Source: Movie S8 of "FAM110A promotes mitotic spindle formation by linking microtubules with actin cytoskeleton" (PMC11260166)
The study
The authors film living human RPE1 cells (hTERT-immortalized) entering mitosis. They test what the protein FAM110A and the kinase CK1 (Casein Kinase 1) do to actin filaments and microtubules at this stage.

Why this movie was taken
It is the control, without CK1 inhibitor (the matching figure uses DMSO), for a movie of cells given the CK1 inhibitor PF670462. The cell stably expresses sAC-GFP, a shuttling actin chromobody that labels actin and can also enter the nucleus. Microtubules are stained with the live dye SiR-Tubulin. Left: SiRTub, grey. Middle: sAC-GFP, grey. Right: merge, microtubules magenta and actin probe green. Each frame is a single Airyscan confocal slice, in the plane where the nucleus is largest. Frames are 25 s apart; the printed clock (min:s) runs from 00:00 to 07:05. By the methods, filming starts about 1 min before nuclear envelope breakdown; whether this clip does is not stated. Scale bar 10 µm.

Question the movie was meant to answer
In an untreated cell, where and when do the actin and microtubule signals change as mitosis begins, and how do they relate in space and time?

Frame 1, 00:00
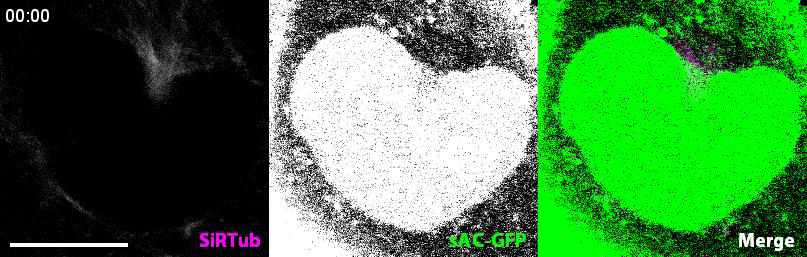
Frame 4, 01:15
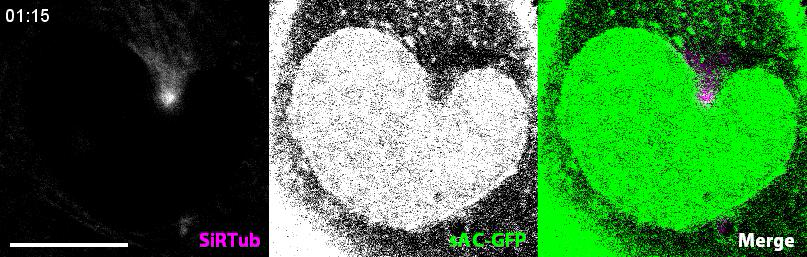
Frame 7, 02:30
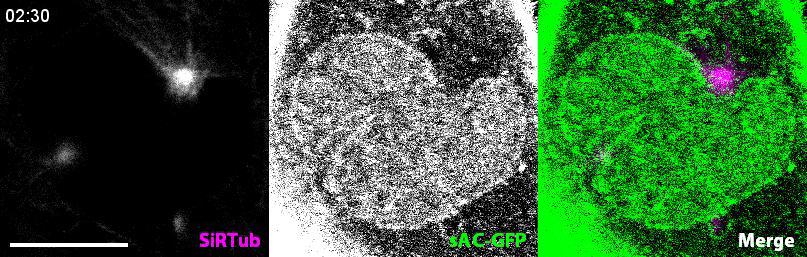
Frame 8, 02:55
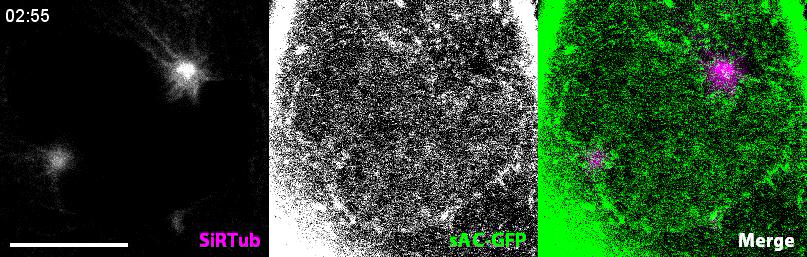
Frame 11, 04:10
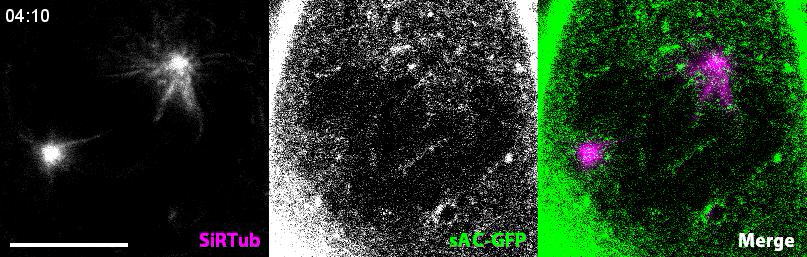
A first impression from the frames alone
The internal actin line may be the continuation of the prophase cleft, as a collapsed envelope groove. Seen: microtubules at 00:00-00:25 overlap the nuclear profile beyond the cleft, as if lying in a groove above or below this plane. At 03:20-03:45 broken sAC-GFP segments run from about the former cleft apex into the interior, and the main line continues in that general direction. Inference: the line may be actin on a folded or collapsed envelope groove made by the centrosome, not a filament built de novo inside the nucleus. The prophase indentation would then set the corridor later used by microtubules. The notes treat cleft and line separately.

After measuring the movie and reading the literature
Does mitotic nuclear actin line continue envelope cleft?
As a dividing human cell's nucleus opens, a thin actin line appears inside it about 3 µm from the dent made by the first centrosome and at an angle to it, so in this cell a leftover envelope fold is neither shown nor excluded, although 4 of 7 other cells in the paper's movies show lines that look like folds by eye.

The deciding test cannot be run: no movie has an envelope marker or z-stack, so whether the line carries membrane is unknown in 8 of 8 cells.

As human cells enter mitosis, centrosomes dent the nuclear envelope, actin gathers outside it, and filaments appear inside the opening nucleus. The first reader asks whether the internal line in this control cell is the far end of the dent.

Both parts are seen. In frames 1-2 microtubules overlie the nucleus about 2 µm beyond the visible cleft, as over a groove partly outside the slice. In frames 9-12 an actin line 3.4-4.7 µm long exceeds every draw of an equal-search null; frame 8 is marginal and frames 4-7 are within null.

The link is weak. The main line begins 3.0-3.4 µm from the frame-6 apex, is turned 30-40 degrees from the frame 4-7 cleft axis and misses the frame 3-6 apices by 1.0-3.6 µm. Against my reading, it passes within 0.8 µm of a doubtful frame-7 apex, a short frame-10 segment does point at the cleft, and the nucleus may have turned by 14-31 degrees, though that estimate is poor. No dark trench preceded the line, but saturation, a closed fold or an out-of-plane fold could hide one. A faint earlier line would also be missed, so new assembly is not shown.

By eye, 4 of 7 other cells have fold-like lines: S1 control, S1 FAM110A siRNA (lines from the notch), S2 and S7 inhibitor. Three do not: S7 control, S3 and S9. Counting only cells with a cleft or groove seen first, it is 3 of 6. None of these was measured for distance or angle. S3 is the clearest negative: its groove is dark (109 against 186) and no clear line follows.

The paper marks this line in Fig. 5C as spindle actin preceding a kinetochore fibre. Its tracing scheme, SI Fig. S4A, masks the nucleus before breakdown and shows no fold exclusion. A fixed z-stack in Fig. 3A shows clefts holding actin and tubulin. Tubulin later reaches the line within 0.4 µm in frames 13-15, then lies 0.85 µm aside, with other peaks nearby.

Actin on envelope remnants, spindle actin preceding fibres and centrosome invaginations are known. What would be new is only that some internal lines are fold actin.

Verdict: cannot tell. About 45% spindle actin separate from the cleft, 38% fold continuous with it, 10% another fold, 7% artefact. A corridor role for microtubules is untested.

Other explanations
(1) Actin on an envelope fold or groove continuous with this cleft, about 38%. FOR: tubulin over the nuclear profile in frames 1-2; perinuclear actin stays on envelope remnants; short frame-10 segment points at the apex; S1 FAM110A siRNA cell has lines running inward from its notch, two side by side in frame 12; S1 control and S2 similar; fixed cell of Fig. 3A has actin and tubulin entering clefts in a z-stack. AGAINST: gap, angle, no trench in S8; 3 of 7 other cells lack it; S3 groove is measurably dark (109 vs 186 at frame 22) with no clear line after, though FAM110A is depleted. FAM110A depletion did not prevent lines in the S1 cell, so it does not excuse S3.
(2) A fold from the second centrosome or lobing, about 10%. FOR: frame-7 curved line and lobes near it. AGAINST: about 50 px away from the later line and within null.
(3) Noise, focus or display, about 7%. AGAINST: four consecutive frames above null maximum. Focus drift bringing a pre-existing structure into view is not excluded.

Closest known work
Nearest: PMC6634967 (opened, passages): actomyosin on the cytoplasmic face of the envelope, staying on remnants after NEBD. Same: would supply actin on a fold. Differs: a shell; no internal fold in passages read.
PMC6520610 (opened, passages): same type of probe and dye, RPE-1; actin in prometaphase precedes kinetochore fibres. Same: the line and timing. Differs: attributed to centrosomes.
PMC10791920 (opened, passages): says centrosome-mediated envelope invaginations were reported before. Same: the cleft. Differs: no internal actin line.
PMC13258745 (opened, passages): contraction of the perinuclear network.
PMC7262599 (abstract only): prophase perinuclear actin.
PMC11260166, source (opened).
Left as new, if true: only the identification of some internal 'spindle actin' lines with fold actin; untested.

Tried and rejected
Main line extended to apex: misses frames 3-6, near frame 7. First null had a smaller search than the line zone; repeated fairly, after which the weak frame-5 dip falls within null and frame 8 is only marginal. Bright or dark precursor in frames 1-7: none beyond null. Outline axis as a rotation correction: unreliable. Frame-7 oblique line as precursor: displaced, within null. Wide cytoplasmic corridor: line is about 6-10 px wide with dark flanks and a one-sided shoulder.

